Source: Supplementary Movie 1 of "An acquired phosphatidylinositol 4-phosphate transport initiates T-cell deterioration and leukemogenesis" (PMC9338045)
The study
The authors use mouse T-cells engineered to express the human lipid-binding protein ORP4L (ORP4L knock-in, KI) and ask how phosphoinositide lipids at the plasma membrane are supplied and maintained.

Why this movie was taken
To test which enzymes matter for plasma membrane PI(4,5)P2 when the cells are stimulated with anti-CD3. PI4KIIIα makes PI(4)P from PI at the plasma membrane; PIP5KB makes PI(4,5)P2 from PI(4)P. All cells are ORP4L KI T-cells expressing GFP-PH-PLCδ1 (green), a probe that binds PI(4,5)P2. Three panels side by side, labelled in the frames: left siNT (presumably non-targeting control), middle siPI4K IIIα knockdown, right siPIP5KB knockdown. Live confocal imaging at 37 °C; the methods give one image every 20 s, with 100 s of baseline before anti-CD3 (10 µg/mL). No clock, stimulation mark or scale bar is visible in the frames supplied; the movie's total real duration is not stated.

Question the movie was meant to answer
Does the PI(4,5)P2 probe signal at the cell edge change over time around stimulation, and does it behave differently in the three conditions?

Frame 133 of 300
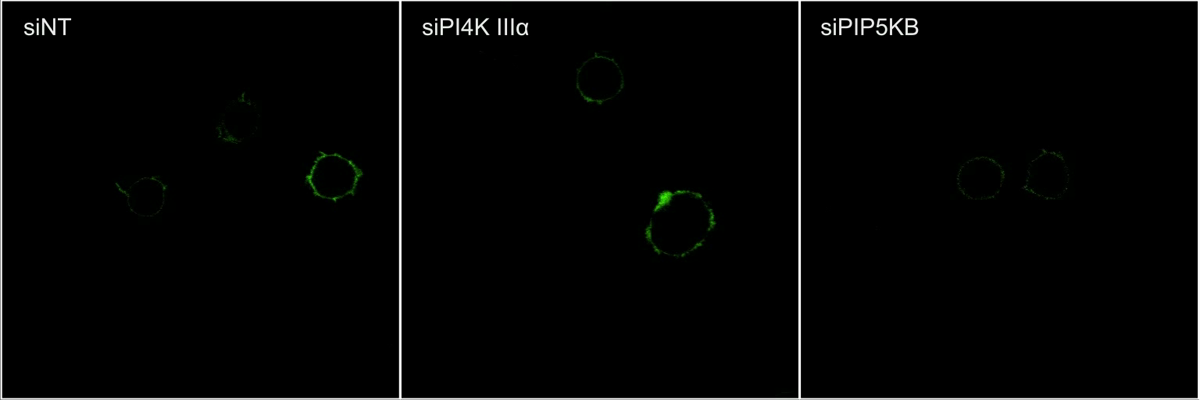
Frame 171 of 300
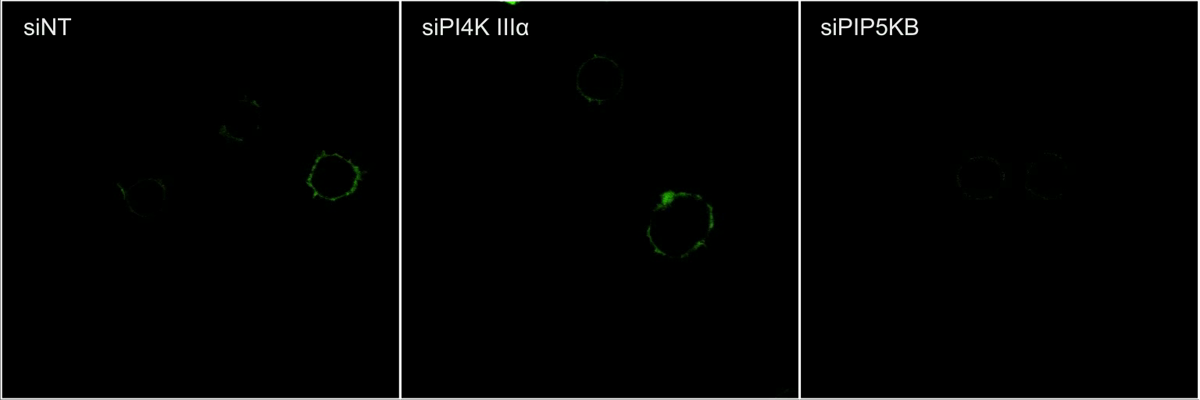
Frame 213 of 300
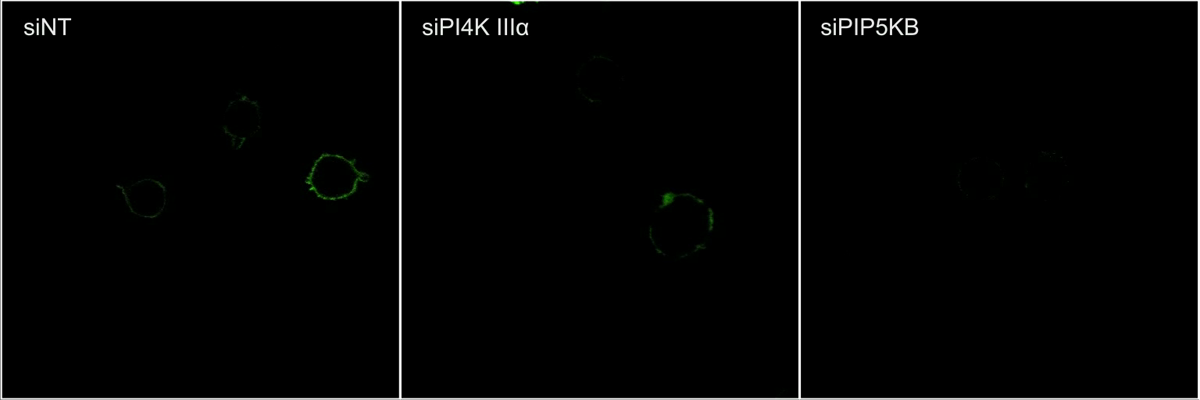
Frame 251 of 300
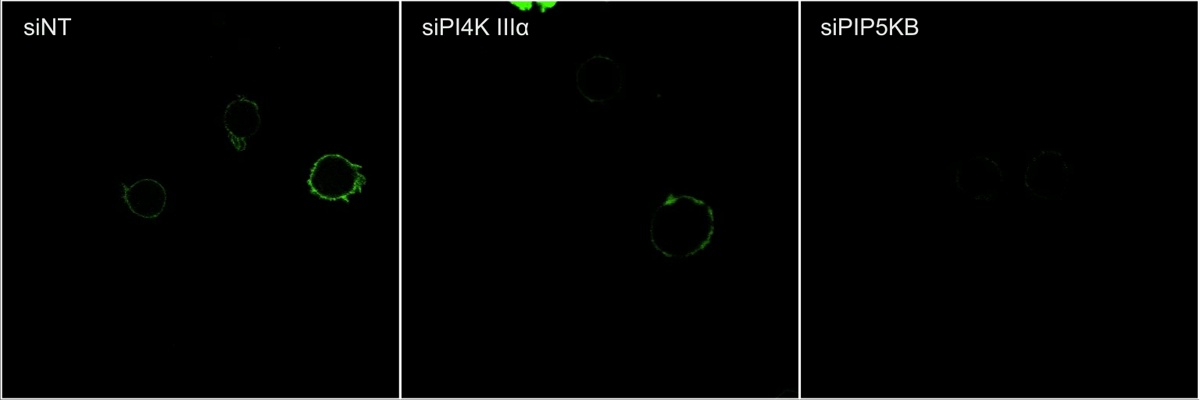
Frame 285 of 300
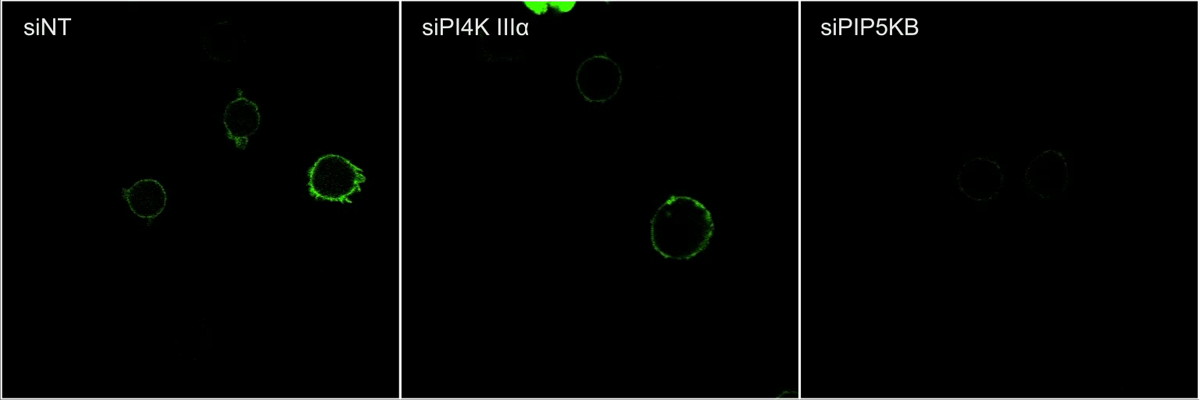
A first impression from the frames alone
PI(4,5)P2 probe is lost and regained by sector, with arcs that persist in place. Seen: the larger cell's rim breaks into separate arcs with dark gaps. One arc on the side away from the cap persists through the trough, and the rim refills first on that side, while the opposite flank stays faint until about frame 257-265. The smaller cell also keeps a crescent longest. Simple bleaching of a freely exchanging probe should be fairly even around a rim. Inference: local synthesis, protected lipid pools, slower PLC access or membrane-ER contact zones could define lasting sectors, with PI4KIIIα-depleted cells rebuilding outward from them. Residual folds or a tilted optical section could give the same pattern.

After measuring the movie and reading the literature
Patchy cell edge while a lipid marker dims
As a green lipid marker fades and returns, the edges of both PI4KIIIα-depleted T cells break into arcs, but two of three control cells become at least as patchy, and in neither depleted cell did the surviving arcs recover ahead of the rest; folds and a general loss of signal are the likelier, but untested, cause.

First, the limit: the decisive tests, an inert membrane marker and a z-stack, do not exist for this movie, so what causes the arcs is untested. The only cells of this knockdown are two.

T cells stimulated through CD3 should spend PI(4,5)P2 and rebuild it. The first reader saw rims of PI4KIIIα-depleted cells break into arcs and proposed membrane sectors that survive and seed recovery.

The arcs are there in 2 of 2 cells. In the larger cell the rim falls from 683 to 122 units and about 29% of angles go dark. One right-hand arc keeps 34-47% of baseline against a median of 19%, and holds 218-279 units over frames 146-206. The smaller cell keeps a lower crescent and a top patch.

The recovery claim mostly fails. In the larger cell the flank below the arc does refill first, at frame 236. But the arc itself fades until about frame 225 and half-recovers at 268-277, level with the opposite flank at 275. The smaller cell has no clear lead (270-278). Survival predicts a sector's own half-recovery in 0 of 2 knockdown cells (rho 0.00, -0.22). Among all seven cells one, very faint, agrees (0.46). Fixed-brightness crossing favours bright arcs in 7 of 7, as it must. A planted 10-frame lag gives rho 0.81; lags of only a few frames could be missed.

Nor is patchiness special to the knockdown: 2 of 3 controls exceed both knockdown cells on rim-sum variation, though one is smoother and a peak-based measure narrows the gap. Their bright patches lie on visible folds. Other movies cannot test the claim; the PI(4)P rims are confounded by Golgi signal.

My preferred account, at about 65%, is uneven and moving membrane seen through a general signal loss with a dark display floor. Worm zygotes give the precedent. Against it, early rim profiles predict the trough only weakly (r 0.18-0.49), and the floor model, with a free offset, places arcs only moderately. Moving folds would be needed, and are inferred.

One caution reaches further. A PH probe leaving the membrane should brighten the interior, yet interior and whole-cell signal fall in 7 of 7 cells and return in 5. Bleaching, focus or detection changes may contribute; the compressed movie cannot say how much.

Fig. 1e plots circumference averages, and the passages found do not discuss sectors. One smooth arc and one early flank in a single cell remain unexplained.

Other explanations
1. Lasting PI(4,5)P2 sectors (local synthesis, protected pools, contact sites), about 7%. For: one arc in 1 of 2 cells persists over 60 movie frames, its neighbouring flank refills early, and early profiles predict it poorly. Against: survivors do not lead recovery by own half-time in 0 of 2 cells supporting; 2 of 3 controls as patchy; published mobility about 0.3 µm2/s (abstract) should even out such sectors, an inference. PI4KIIIα dependence, ORP4L or ER contacts: untested.
2. Tilt or focal-plane change as the main cause of the arcs, about 15%. For: the larger cell shrinks from 32 to 30 px, moves 4-5 px and loses its cap; faint neighbours in the siNT and siPI4KIIIα panels fade and return, though the siNT one already flickers before the fade. Against: the smaller cell fragments with radius nearly fixed (22.5 to 22.1 px).
3. Even PLC-driven lipid loss over a folded rim with no global optical change, about 10%. For: the anti-CD3 design; near-simultaneous troughs within a panel (178 in 3 of 3 siNT, 217 in 2 of 2 siPI4KIIIα), which optical change would also give; weak return in 2 of 2 siPIP5KB cells. Against: no interior rise in 7 of 7 cells, though the black floor could hide a small one.
4. Random noise, under 1%: split-half r 0.92-1.0 in the 6 cells printed.

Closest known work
Nearest opened: PMC6679585 (passages). Apparent PH-PLCδ1 domains in worm zygotes are filopodia: general membrane markers show them too and membrane topology accounts for the brightness; the authors extend the caution to ruffles and folds. Same probe and same kind of caution; differs in organism and has no dimming and recovery. Left as new here: only one persistent arc and one early-refilling flank in one T cell, cause unknown.
PMC6162341 (opened, passages): real local PI(4,5)P2 loss and recovery at the cytotoxic T-cell synapse with PIP5K release; there the sector is set by target contact, none visible here.
PMC9810531 (opened, passages): anti-CD3 PIP2 depletion and Nir3-dependent replenishment, mean TIRF intensity; no sectors in the passages read.
PMC9698391 (opened, passages; mobility statement from its abstract): PI(4,5)P2 diffuses rapidly.
PMC6113233 (opened, passages): PIP2 probes move to the cytosol on depletion; here no interior rise is seen.
PMC8583820 and PMC10445746 (not opened, abstracts only): cytoskeletal confinement of PI(4,5)P2; tubby probe at ER-membrane junctions.

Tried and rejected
Needed but impossible here: inert membrane marker, z-stack, more cells, and co-imaged PIP5K, ORP4L or ER contacts. A check failed on memory and was rerun as a check. A check was cut off, so siPIP5KB right-cell sector numbers are missing.

Results against my reading: weak baseline-trough correlation in all five siNT and siPI4KIIIα cells (0.18-0.49); one siNT cell (right, CV 0.45) smoother than both knockdown cells; peak-based CV narrows the control difference; siPIP5KB left rho 0.46 supports the sector claim; in the smaller siPI4KIIIα cell survival relates to absolute gain (rho 0.46, circular p 0.04; larger cell 0.12, p 0.33); the floor model has a free offset and locates arcs only moderately.

Withdrawn from my first draft: Movies 2 and 3 as repeats (Golgi signal in the measuring band), and whole-cell signal 'returning everywhere' (5 of 7). Saturation is not the cause: 60 pixels of 250 or more in the siPI4KIIIα panel at frame 1, none in the sampled frames from 146. Movie 3 debris fades largely without recovery, which hints at bleaching there; Movie 1 has no clean inert object.

